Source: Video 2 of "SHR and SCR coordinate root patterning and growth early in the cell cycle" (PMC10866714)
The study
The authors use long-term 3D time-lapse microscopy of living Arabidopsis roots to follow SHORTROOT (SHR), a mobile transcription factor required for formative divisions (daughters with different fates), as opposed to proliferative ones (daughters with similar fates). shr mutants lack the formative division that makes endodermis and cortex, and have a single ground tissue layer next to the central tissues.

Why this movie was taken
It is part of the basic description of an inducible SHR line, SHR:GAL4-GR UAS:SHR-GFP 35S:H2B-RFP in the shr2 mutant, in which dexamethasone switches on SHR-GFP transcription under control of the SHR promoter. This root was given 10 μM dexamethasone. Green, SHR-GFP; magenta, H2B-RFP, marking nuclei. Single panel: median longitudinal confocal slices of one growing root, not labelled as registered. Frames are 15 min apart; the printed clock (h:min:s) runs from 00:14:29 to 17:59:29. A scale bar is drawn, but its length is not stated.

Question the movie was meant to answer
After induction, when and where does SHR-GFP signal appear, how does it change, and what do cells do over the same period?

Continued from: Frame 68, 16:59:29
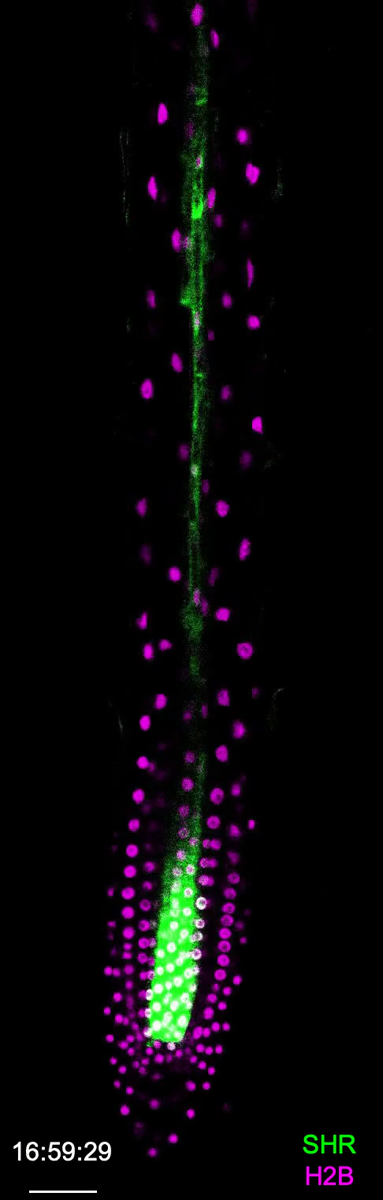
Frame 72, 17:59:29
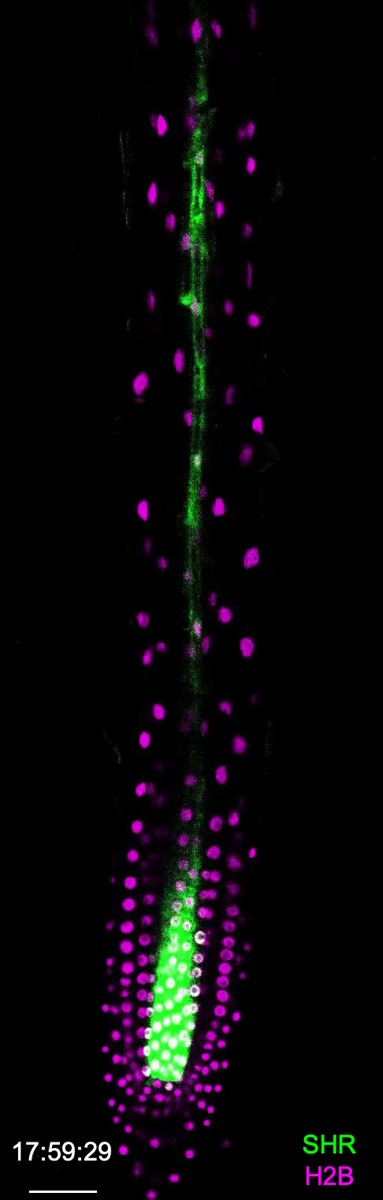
Two-layered ground tissue now runs along both flanks of the SHR domain: the opposite flank keeps six consecutive paired levels from 16:59 to 17:59, reaching down to the cell next to the niche, and the first flank keeps its pairs, though several outer partners are out of the plane. No new formative division is visible in the ground tissue this hour. The layer is consolidating instead. In the newest pairs of the opposite flank, the inner nuclei gain SHR-GFP during the hour while the outer ones stay nearly empty, so SHR returns after mitosis selectively to the daughter touching the stele. This is what endodermis does in wild type and fits continued supply plus retention, probably with SCARECROW.

Only the last ground tissue cell at the niche on the opposite flank remains single and SHR-positive, at the position of the cortex/endodermis initial.

Outside the SHR domain, near the niche, two epidermal or lateral root cap cells divide: one shows two chromatin bars stacked along the root axis at 17:44, its inner neighbour a compact plate, and each has two nuclei by 17:59. SHR-negative tissue therefore keeps dividing.

Stele SHR remains high, the quiescent centre nucleus stays positive, signal persists in much older stele, and elongation continues to carry the tip forward.

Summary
The stele makes SHR, and the protein moves into the surrounding ground tissue, where it can change the plane of division. In this *shr2* root, the ground tissue begins as a single layer without detectable SHR-GFP (00:14). After dexamethasone, SHR appears in young stele near the stem cell niche at about 01:59 and rises steeply. From about 03:15–03:45 it collects in nuclei of the adjacent layer, probably retained by SCARECROW, as known from wild type. Two SHR-containing ground tissue cells first divide proliferatively (about 07:59 and 09:00). The first formative division follows at 09:44, a burst of about five more between 12:29 and 12:59, and others until 16:14. All four daughters of the proliferative divisions later divide formatively, about seven hours after their mothers. By 17:59 about nine levels on one flank and six on the other have become two-layered. SHR falls in nuclei before they divide, then returns mainly to the inner daughter of formative pairs. Meanwhile, elongation of cells behind the meristem keeps carrying the tip forward.

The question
The movie answers most of this. The timing and location of SHR are clear: none detectable before 01:59, then young stele, adjacent ground tissue nuclei from 03:15–03:45, a strong, graded stele domain by 06:44, and a nucleus at the quiescent centre's position from about 08:30. Signal stays out of the epidermis. Abrupt rises and falls of the whole domain (for example 07:29, 09:29, 12:59, 14:14 and 16:44) are changes of optical plane, and stele signal nears the display's limit. Cells divide proliferatively at 07:59 and 09:00, and formatively from 09:44 to 16:14, most of these as compact chromatin followed by persistent side-by-side nuclei. A few shootward pairs are dim and less certain. Division planes are inferred from nuclei, since no walls are labelled. One root without an uninduced control cannot prove that SHR caused these divisions, nor establish a threshold dose.

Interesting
First, the earliest formative division occurs in a cell with less SHR than undivided cells nearer the niche, and cells with very little SHR follow by 12:59. Cells exposed for only part of a cycle divided proliferatively, yet their daughters, which regained SHR early in the next cycle, divided formatively. Exposure early in the cell cycle may matter more than peak SHR, though longer exposure would also fit. Confidence is moderate; tracking SHR in 3D with cell-cycle reporters, at several dexamethasone doses, would test this.

Second, SHR declines over roughly 15 minutes to an hour or more in nuclei that are still round, before both kinds of division, while neighbours keep theirs. It then returns to inner rather than outer formative daughters. Late-cycle degradation or reduced import, followed by unequal supply or retention, could explain this and help separate endodermis from cortex. Confidence is high for the decline and the inequality, low for the cause; photoconvertible SHR, a SCARECROW reporter and blocked plasmodesmata could separate these causes.

Third, signal appears in much older stele from about 09:00, with a weaker stretch between it and the meristem by 17:59. Another induced root of the same line, imaged for SHR along its full length, also fills older stele progressively, so autofluorescence alone is unlikely. Mature vascular cells may express SHR separately, or dexamethasone may reach them later. Confidence is moderate for the appearance, low for the cause; uninduced roots and a nonmobile *SHR* promoter reporter would help.

